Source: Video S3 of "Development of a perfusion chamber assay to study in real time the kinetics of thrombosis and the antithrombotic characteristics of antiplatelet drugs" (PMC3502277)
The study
The authors draw human blood through glass capillaries coated with human type III fibrillar collagen at arterial shear rates, image platelet deposits by epifluorescence, and test how antiplatelet drugs affect thrombus growth and stability.

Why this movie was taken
It is the drug-combination example. Blood is from a person who took aspirin (325 mg/d for 3 days; COX-1 inhibitor), with 10 µM 2-MeSAMP (P2Y12 antagonist) added; wall shear rate 1500/s. Blood contains a factor Xa inhibitor as anticoagulant. Platelets are labelled with rhodamine 6G. The view is a single tilted, three-dimensional-looking surface. For the companion Video S1, colour from red to white peaks means increasing platelet accumulation; the same scale is presumably used here. The assay images 360 x 270 µm of capillary wall at 1 image per s, usually for 5 min; the movie's own frame interval and scale are not stated, and no clock is visible in the frames supplied.

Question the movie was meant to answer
How does platelet accumulation on collagen change over time under flow when both drugs are present?

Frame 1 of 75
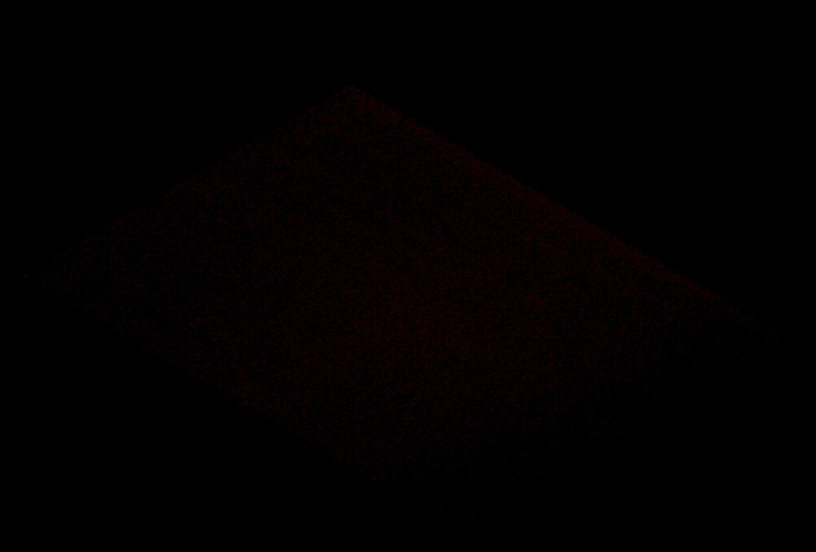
The collagen-coated wall is still essentially bare, with no thrombus yet. Rhodamine 6G signal is barely above black as recorded, and even brightened it shows only fine speckle with broad, smooth unevenness and no discrete peaks. That is probably camera noise, uneven illumination and perhaps a haze from labelled platelets passing in the blood, although a few scattered adherent platelets could be hidden in it.

The system imitates an injured artery, where blood meets exposed collagen. From other work, at shear near 1500/s, von Willebrand factor captured on collagen catches platelets through GPIb, slowing them enough for GPVI and integrin α2β1 to engage the fibrils. GPVI signalling then activates αIIbβ3, which links platelets through fibrinogen and von Willebrand factor. Activated platelets release ADP and thromboxane A2, recruiting more from the stream and building the deposit upward.

Here aspirin prevents platelets from making thromboxane, and 2-MeSAMP blocks P2Y12, the ADP receptor that sustains αIIbβ3 activation. The factor Xa inhibitor should also keep thrombin and fibrin low. Collagen capture and ADP signalling through P2Y1 should remain, so the test is whether platelets that adhere can still build aggregates, and whether those aggregates withstand the flow.

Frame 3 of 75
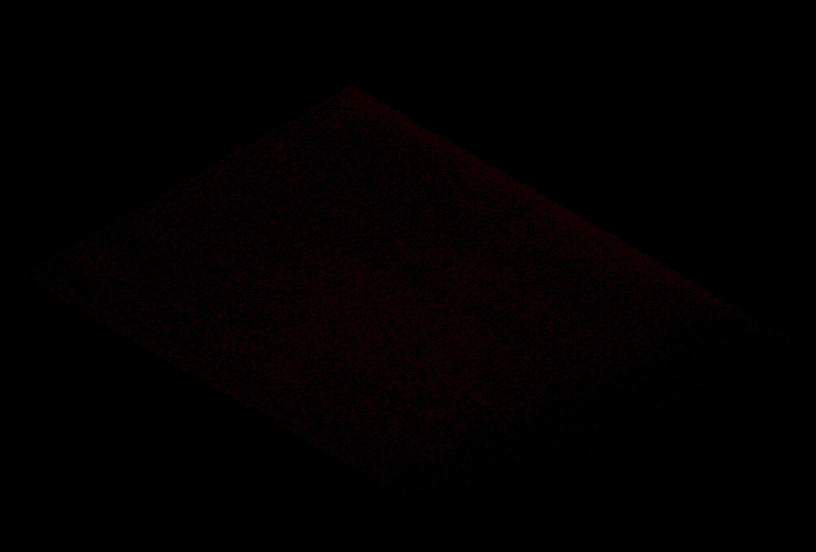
Platelets have not yet built any aggregate on the collagen, and none can be shown to have landed. The rhodamine 6G signal is still near black. A few compact spots reach slightly above the speckle, but they are no more numerous or prominent than the noise peaks expected at this level, and they do not mark places that were brighter a frame earlier. They are best read as noise; single platelets just caught or passing cannot be excluded. The broad haze is marginally stronger and has shifted, which fits uneven background better than a deposit.

The first real captures should come through GPIb holding von Willebrand factor on collagen, followed by GPVI engagement. Neither drug directly blocks that step, so sparse early arrivals would not show drug failure. The drugs' effect should appear later, in whether captured platelets recruit others.

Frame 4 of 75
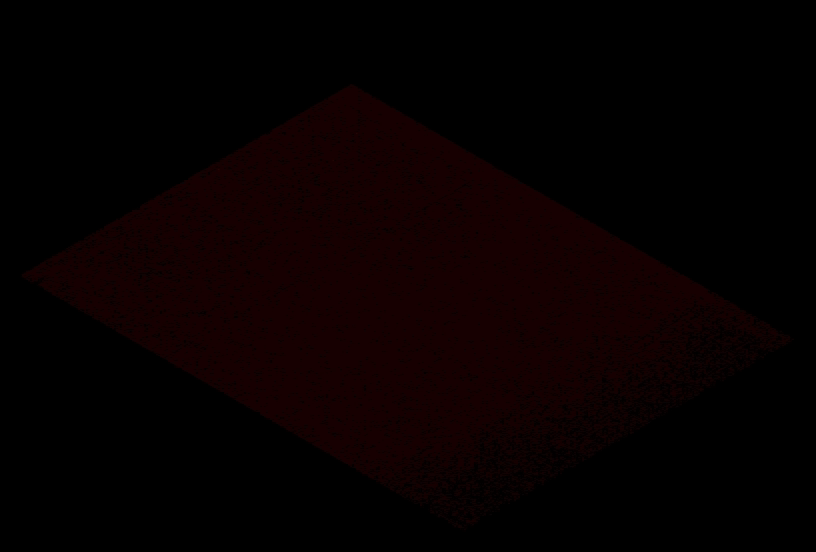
Platelets have yet to form a visible deposit on the collagen, and the sudden faint sheet across the wall is probably a display or background step rather than a biological event. In a single frame step the rhodamine 6G signal rises from broken speckle to an almost continuous sheet capped at one uniform, very dark level. Platelet capture should instead add separate points that stay put and grow. Labelled blood filling the lumen could raise a flat haze, but a signal this close to black crosses the lowest display step with a very small offset, so arrival cannot be inferred.

One end stays patchy, probably because light is weaker there. It is unlikely to mark late-arriving blood: at 1500/s, even platelets a couple of micrometres from the wall move at about 3 mm/s and would cross this field in roughly a tenth of a second.

Nothing here tests the drugs yet, since their effect depends on adherent platelets recruiting others.

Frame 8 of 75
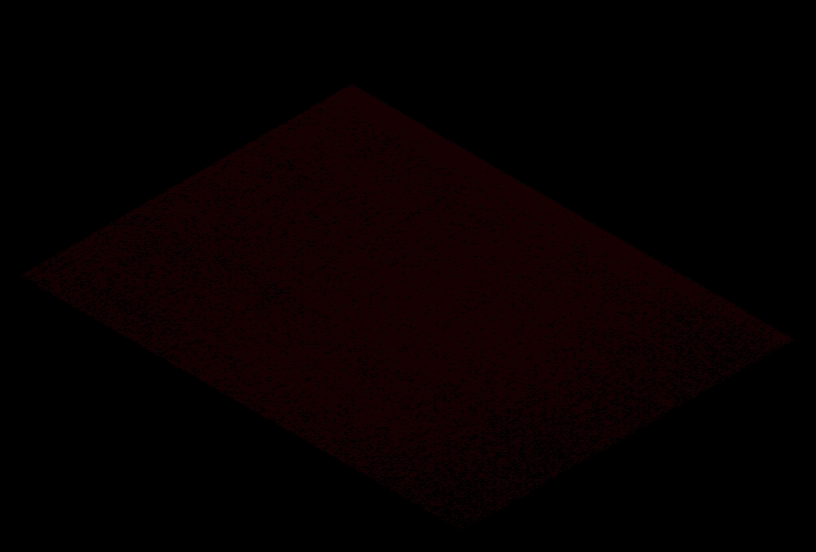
Platelets still form no detectable deposit on the collagen. The faint rhodamine 6G sheet persists, but it becomes slightly more broken, especially toward both ends of the field, and no compact spot stays put and brightens. Captured platelets should add fixed points of signal, so this slow, diffuse loosening more probably reflects small changes in background fluorescence or illumination. It is too close to black to count as platelets detaching.

Single platelets may already be tethered through von Willebrand factor and GPIb, below what this display resolves. The lack of growth is not evidence of drug effect: the untreated companion movie also opens with several frames that show only a faint sheet, before its first fixed spots.

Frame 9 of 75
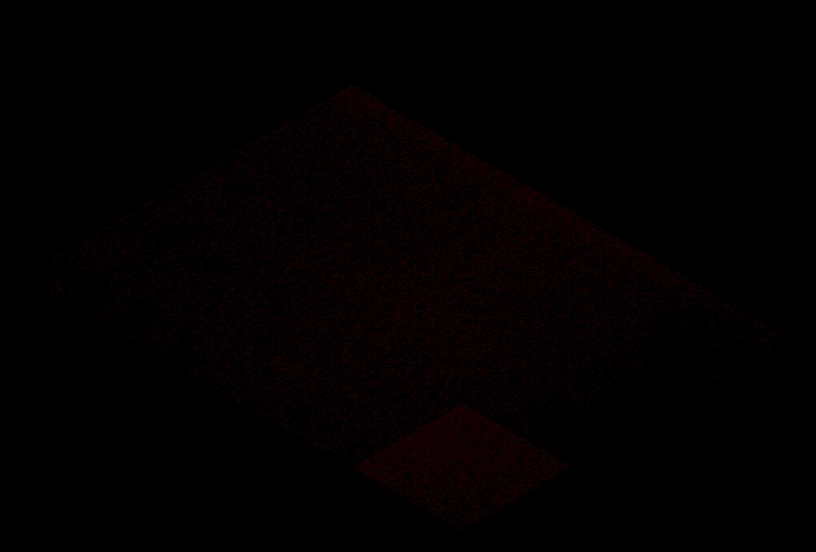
Platelets still show no detectable deposit on the collagen, and the abrupt fall in rhodamine 6G signal is unlikely to mean that adherent cells were lost. In one frame step the faint sheet breaks into sparse speckle over nearly the whole wall. Detaching platelets or emboli would instead empty particular sites. The exception, a straight-edged patch at one corner, follows the geometry of the rendered surface and is probably a processing or rendering tile rather than a thrombus; the companion movies show similar straight-edged sheets before their deposits form.

A background that can drop this suddenly, with a tile left out, supports an offset or display step as the source of the sheet.

Single platelets held by GPIb and von Willebrand factor could still be hidden. What remains absent is stable, local growth, so the system is still in the period before measurable adhesion and says nothing yet about the drugs.

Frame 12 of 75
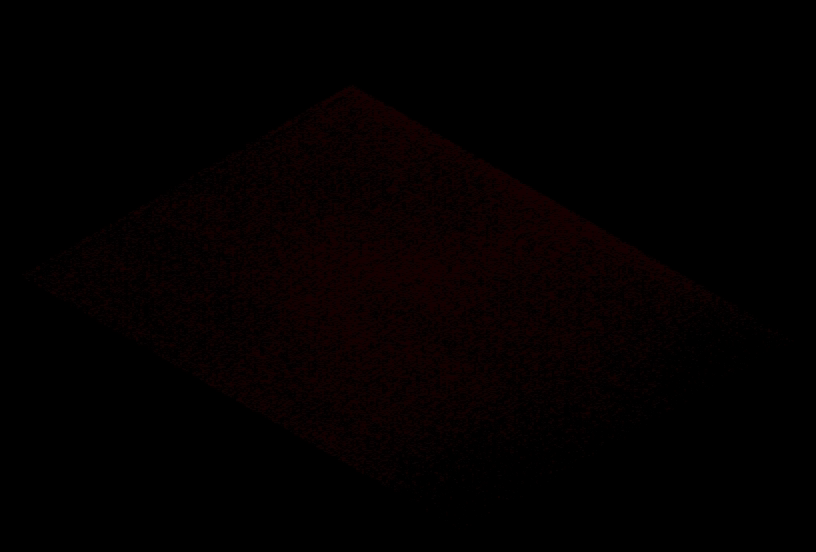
Platelets still form no detectable deposit on the collagen, although the signal is rising slowly. After the abrupt drop, rhodamine 6G signal recovers step by step, most in the middle of the wall and along one margin, while the opposite corner stays nearly dark. Single platelets landing at many sites could raise it gradually, as could more labelled blood within the depth of focus. However, the rise is smooth, the number of point-like peaks stays at the noise level, and the pattern follows the unevenness seen from the start, so a drifting background under uneven illumination explains it better. It is also smaller than the earlier swing.

The straight-edged patch vanished within one frame, supporting an artefact rather than a detached thrombus.

Any hidden adhesion would be the GPIb- and collagen-receptor-dependent step that both drugs leave largely intact. Platelet-on-platelet recruitment, which they should weaken, would need local peaks that persist and grow, and none has appeared.

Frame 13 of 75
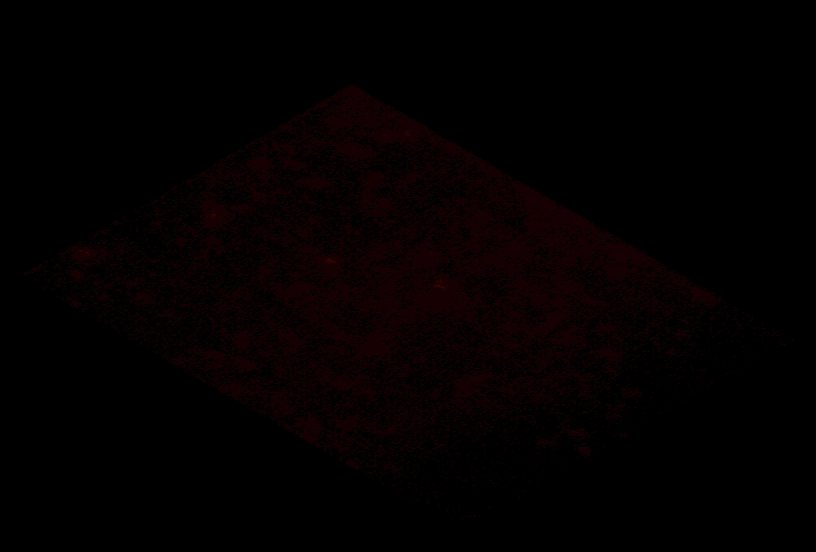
Platelets now seem to be reaching the collagen and attaching at many separate sites, the first convincing sign of adhesion. In one frame step, rhodamine 6G signal changes from smooth speckle to dozens of soft patches, a few with brighter compact cores. Patches also appear in the formerly dark corner, while gaps between them stay dark, which a uniform background shift would not produce. Such scattered sites fit independent captures by von Willebrand factor and GPIb, then collagen receptors, a step neither drug directly blocks. The brighter cores could be small platelet clusters or single bright cells, including labelled leukocytes, and the blurred patches could be cells passing out of focus. Only persistence will confirm attachment.

Because so many sites appear together, labelled blood may only now have arrived. The quiet period before should therefore not count as drug effect or adhesion lag; both companion movies, untreated and P2Y12-blocked, also start with blank frames before spots appear. Recruitment onto these sites is still untested.

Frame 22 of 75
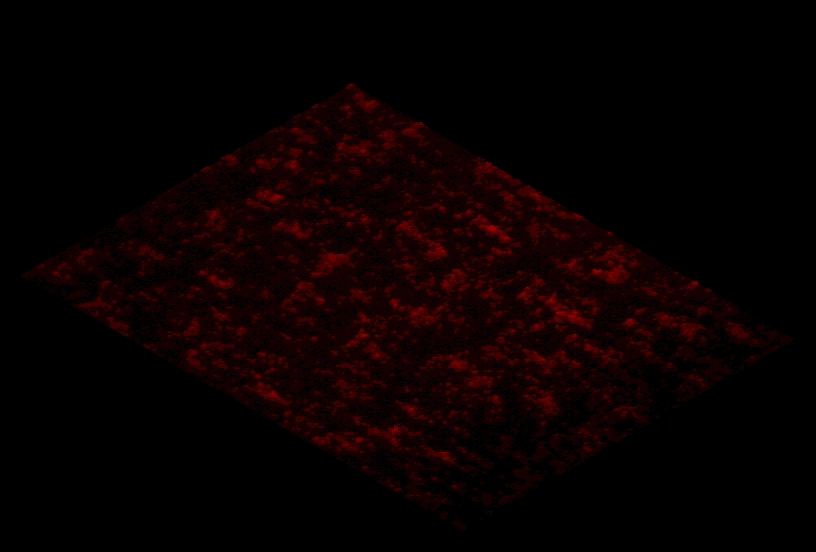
Platelets are now firmly adhering to the collagen and beginning to gather in small clusters. Bright cores from frame 13 persist in place through fast flow, confirming attachment there, while many of the softer patches do not resolve into lasting spots. Sites multiply sharply at the start of the interval, then more steadily, filling much of the bare wall with fine rhodamine 6G spots; the corner that was dark is reached late and stays sparse.

Both processes contribute to the gain. The number of sites more than doubles, as expected of von Willebrand factor–GPIb capture followed by GPVI and α2β1 binding, which both drugs leave largely intact. The average site also rises about threefold above its surroundings, and some widen into irregular groups. Newcomers may be sticking to adherent platelets through αIIbβ3, supported by residual P2Y1 signalling, or simply landing on the same collagen-rich patches.

Dark gaps remain and no signal approaches the pale end of the scale, so the deposit is thin. The untreated companion movie has several times more signal an equal number of frames after its first spots. That fits drug-slowed growth, provided the two movies share a frame interval, display scale and similar blood.

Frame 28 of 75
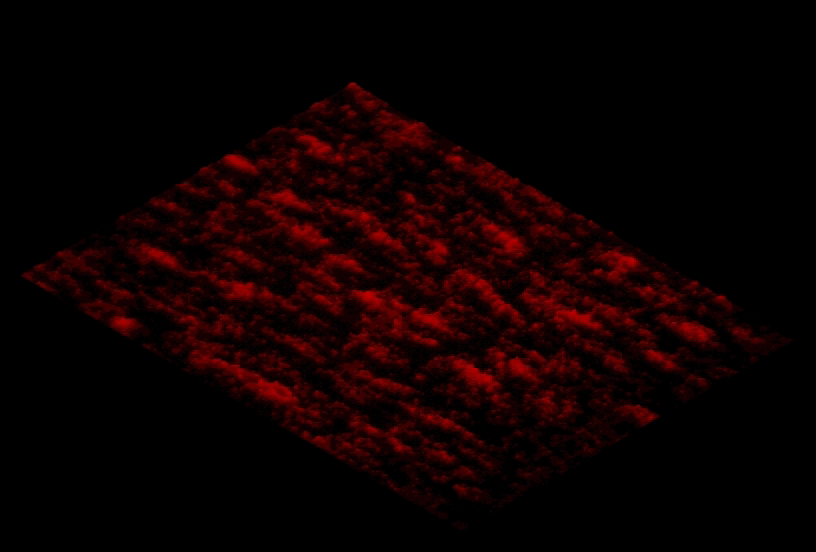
Platelets are now being recruited locally, and the scattered clusters are growing into small aggregates. From about frame 24, many fixed sites brighten and lengthen while gaps between them stay dark, so growth now favours occupied sites over bare collagen. The faint haze between sites vanished in one frame while the spots stayed put, so that was background, not detachment.

The aggregates lengthen along one shared axis, parallel to the field's long side. This is probably the flow direction, with arriving platelets sticking along the slower-moving lee of each aggregate, although aligned collagen fibrils could also guide them.

This strengthens the case for platelet-on-platelet binding, so the two drugs have not abolished it. GPVI signalling and ADP acting through P2Y1 could still switch on enough αIIbβ3, helped by von Willebrand factor bridging through GPIb. Signal remains far from the pale end, so the aggregates are probably still low. Their stability is untested, as no established one is seen to break away.

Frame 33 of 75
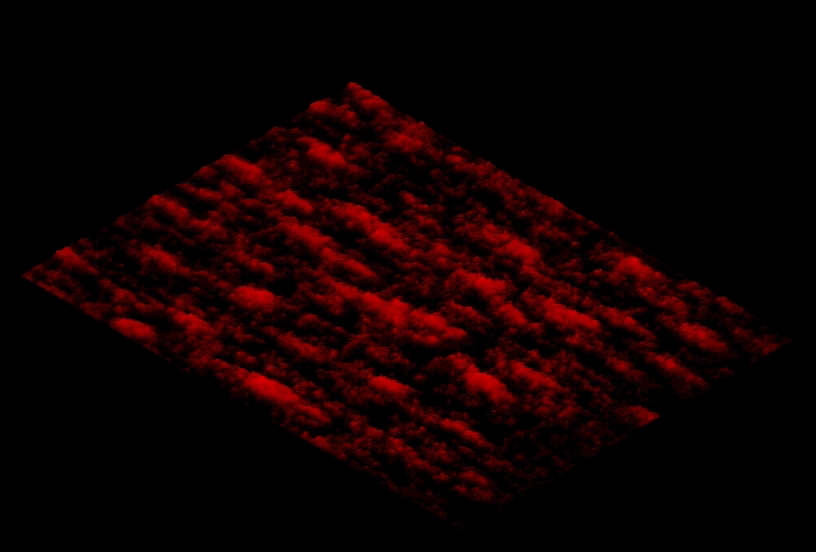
Platelets keep joining existing aggregates, which are now lengthening and beginning to merge. Rhodamine 6G signal rises at the same sites, and neighbouring clusters near the middle of the wall join into longer ridges. Several aggregates extend roughly 10–15 µm further toward the same end of the field's long axis while their opposite edges advance only a few micrometres, taking the field as 360 µm long. This strengthens the case for lee-side growth, with flow probably running toward that end. A few compact aggregates instead travel whole, one by about 10 µm with little lengthening, so creep along the flow has begun beside growth.

New platelets are therefore sticking mainly to other platelets, probably through αIIbβ3 supported by GPVI and P2Y1 signalling, despite both drugs. Gaps between aggregates stay open and darken slightly in the last steps; bare and thinly covered areas fall together, so a background drop is likelier than detachment of weakly tethered platelets.

One small cluster fades, perhaps losing a few platelets, yet no large aggregate breaks away. Signal remains well below the pale peaks, so accumulation is still modest.

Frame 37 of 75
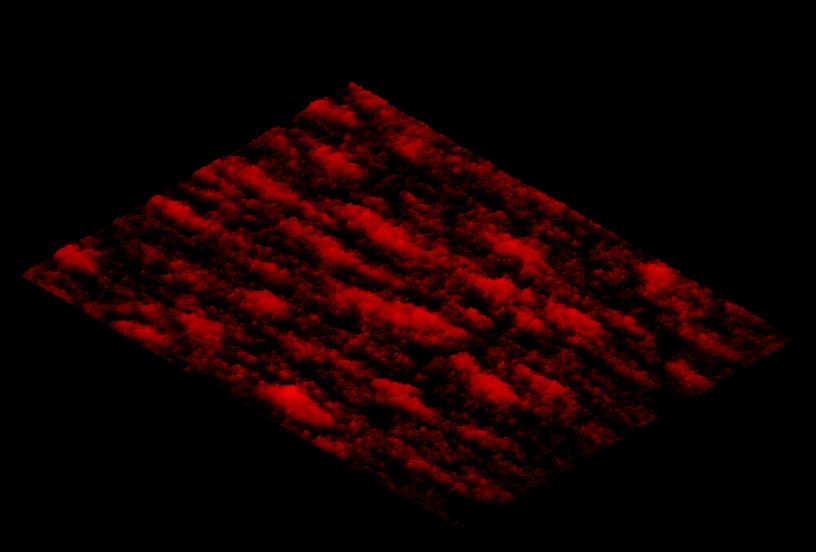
Platelet aggregates keep growing, but the brightest is now yielding to the flow. Rhodamine 6G signal rises at many sites, and neighbouring clusters near one end of the wall join into a continuous ridge as platelets fill the gap between them.

The brightest aggregate, along one margin, brightens while both its upstream and downstream edges shift by about 20 µm toward the presumed downstream end, with a clear move in the last step. A few others shift similarly, while the upstream end of the large central ridge holds, so the field itself has not moved. Creep, or upstream loss balanced by downstream gain, now accompanies lee-side growth even in the largest deposit.

Taller aggregates feel more drag. From other work, continuous P2Y12 signalling is needed to keep αIIbβ3 active and prevent disaggregation (PMC2853564), so its blockade probably leaves weaker platelet–platelet bonds. In the untreated companion movie, aggregates grow without measurable creep, which supports that reading although the blood may come from a different person. One modest cluster fades over several frames, and a patch at the downstream border dims, perhaps through platelet loss or displacement. Net accumulation still continues.

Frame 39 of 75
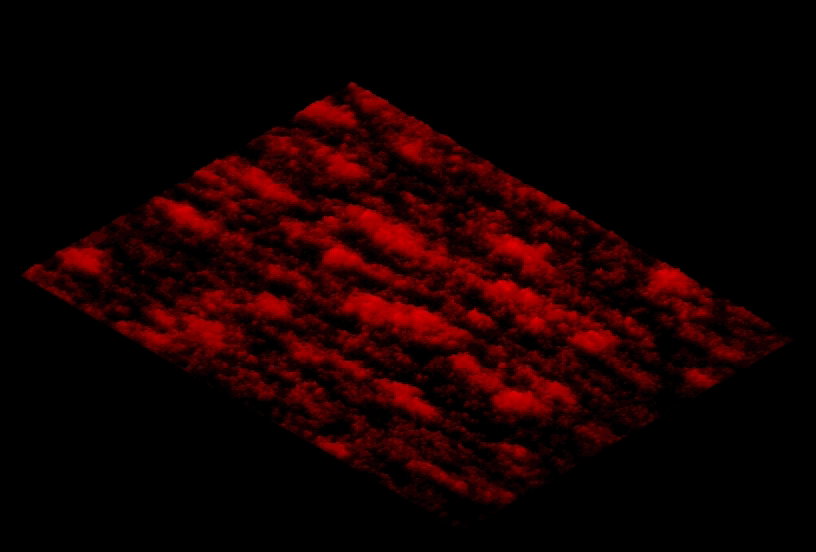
The brightest platelet aggregate, at the margin, has broken away from the wall, the first clear embolization in this movie. It disappears within one frame step, by frame 38, and stays gone while neighbouring aggregates remain, so this is local loss rather than a background change. Its downstream shift in the previous interval now looks like yielding before failure.

Weak, patchy rhodamine 6G signal remains on its footprint, above that of the surrounding low areas, suggesting that a thin layer of platelets still holds the collagen. The break therefore probably ran mainly between platelets, where αIIbβ3 bonds failed, rather than at the GPIb, GPVI and α2β1 attachments beneath. P2Y12 blockade would favour such failure: in other flow experiments over collagen it made thrombi smaller and increased embolization (PMC2853564). Absent thromboxane and scarce fibrin could contribute. The untreated companion movie shows no comparable abrupt loss.

Several surviving aggregates shift downstream or gather into shorter, brighter mounds, including one ridge near the middle whose upstream part dims. Sliding, contraction, or upstream shedding with downstream capture could each explain this. Growth continues elsewhere and total signal still rises, so accumulation for now outpaces loss.

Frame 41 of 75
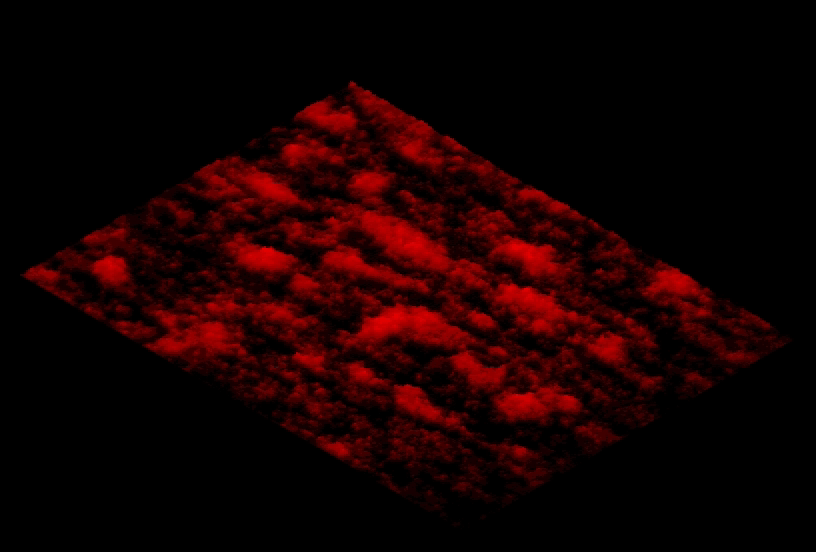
Flow is now displacing whole platelet aggregates, and some seem to reattach downstream. In the last frame step, an aggregate near the upstream border vanishes, leaving only weak rhodamine 6G signal, while one of similar brightness appears about 60 µm further along the same flow line, less than two of its own lengths away. It probably slid, rolled or briefly detached before being caught again, but its path is not seen, so loss of one and arrival of another remains possible. Two other aggregates move shorter distances in the same direction while neighbours hold, supporting the inferred flow direction. The broad central ridge is also pushed together: its upstream end moves about 20 µm downstream while its far end holds, leaving a shorter, arched and brighter ridge. A ridge and a smaller cluster near the downstream border largely disappear, by embolization or by being carried out of view.

Recapture suggests that displaced platelets stay adhesive, probably through GPIb–von Willebrand factor and residual αIIbβ3 bonds. P2Y12 blockade would weaken αIIbβ3 anchorage, favouring such instability. Local signal can therefore rise by relocation, without recruitment of new platelets from the blood.

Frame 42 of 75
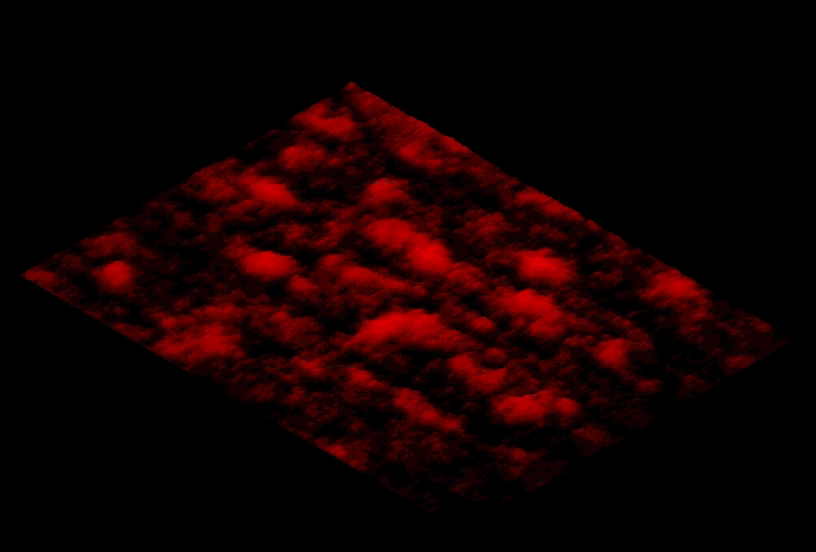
Flow continues to rearrange the platelet aggregates, pulling mass downstream within some and moving others bodily, with no large embolization in this step. The long ridge in the middle of the wall draws into two lobes: its upstream part narrows while its downstream part becomes a brighter mound. Two neighbouring aggregates shift downstream, one becoming more compact and brighter. The broad arched ridge beside them stays anchored, so this is not simply movement of the field.

Sliding platelets probably pile up where downstream contacts still hold. Contraction driven by platelet myosin could also tighten the mounds, but it would not by itself explain the shared downstream direction. The uneven behaviour suggests that anchorage varies between aggregates, perhaps with local collagen density and αIIbβ3 bonding, which P2Y12 blockade should weaken.

Fine texture softens across the whole wall at once, probably from focus or processing, so the fading of thin deposits between aggregates cannot be read as platelet loss.

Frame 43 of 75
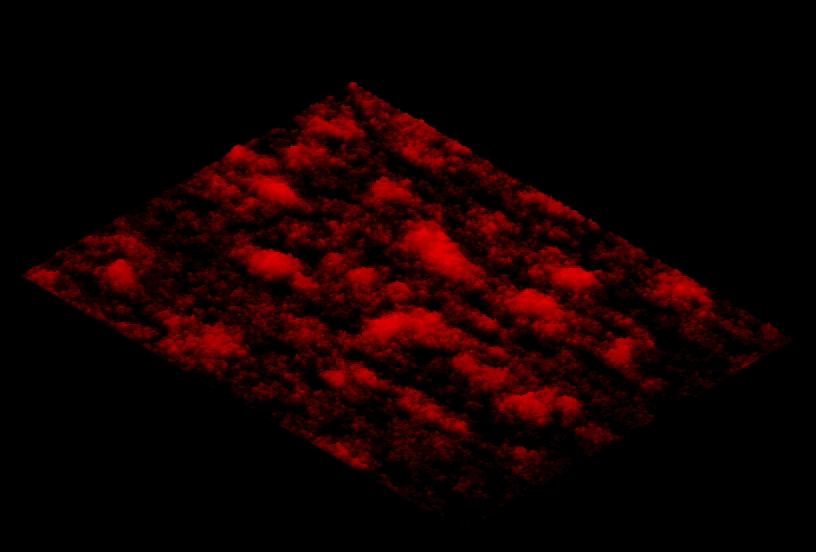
Flow is still pushing platelet aggregates downstream, and they now join and split as they move. The upstream lobe of the long central ridge advances into its downstream lobe, leaving a dim footprint and forming one compact, brighter mound. So the two lobes of the last note were a stage of collapse, probably because platelets slid until they met a better-anchored part. A neighbouring aggregate shifts the same way, while the broad arched ridge holds. Beside them, a low ridge separates into two small clusters, suggesting that its internal platelet bonds yielded, as weak αIIbβ3 bonding under P2Y12 blockade would favour.

A bright cluster also appears at the upstream border. Its sudden arrival suggests a ready-made aggregate sliding in or being recaptured, rather than growth from single platelets, though its path is unseen.

Fine rhodamine 6G texture returns everywhere at once, confirming that its softening was optical or processing-related; a thin platelet layer still covers much of the collagen.

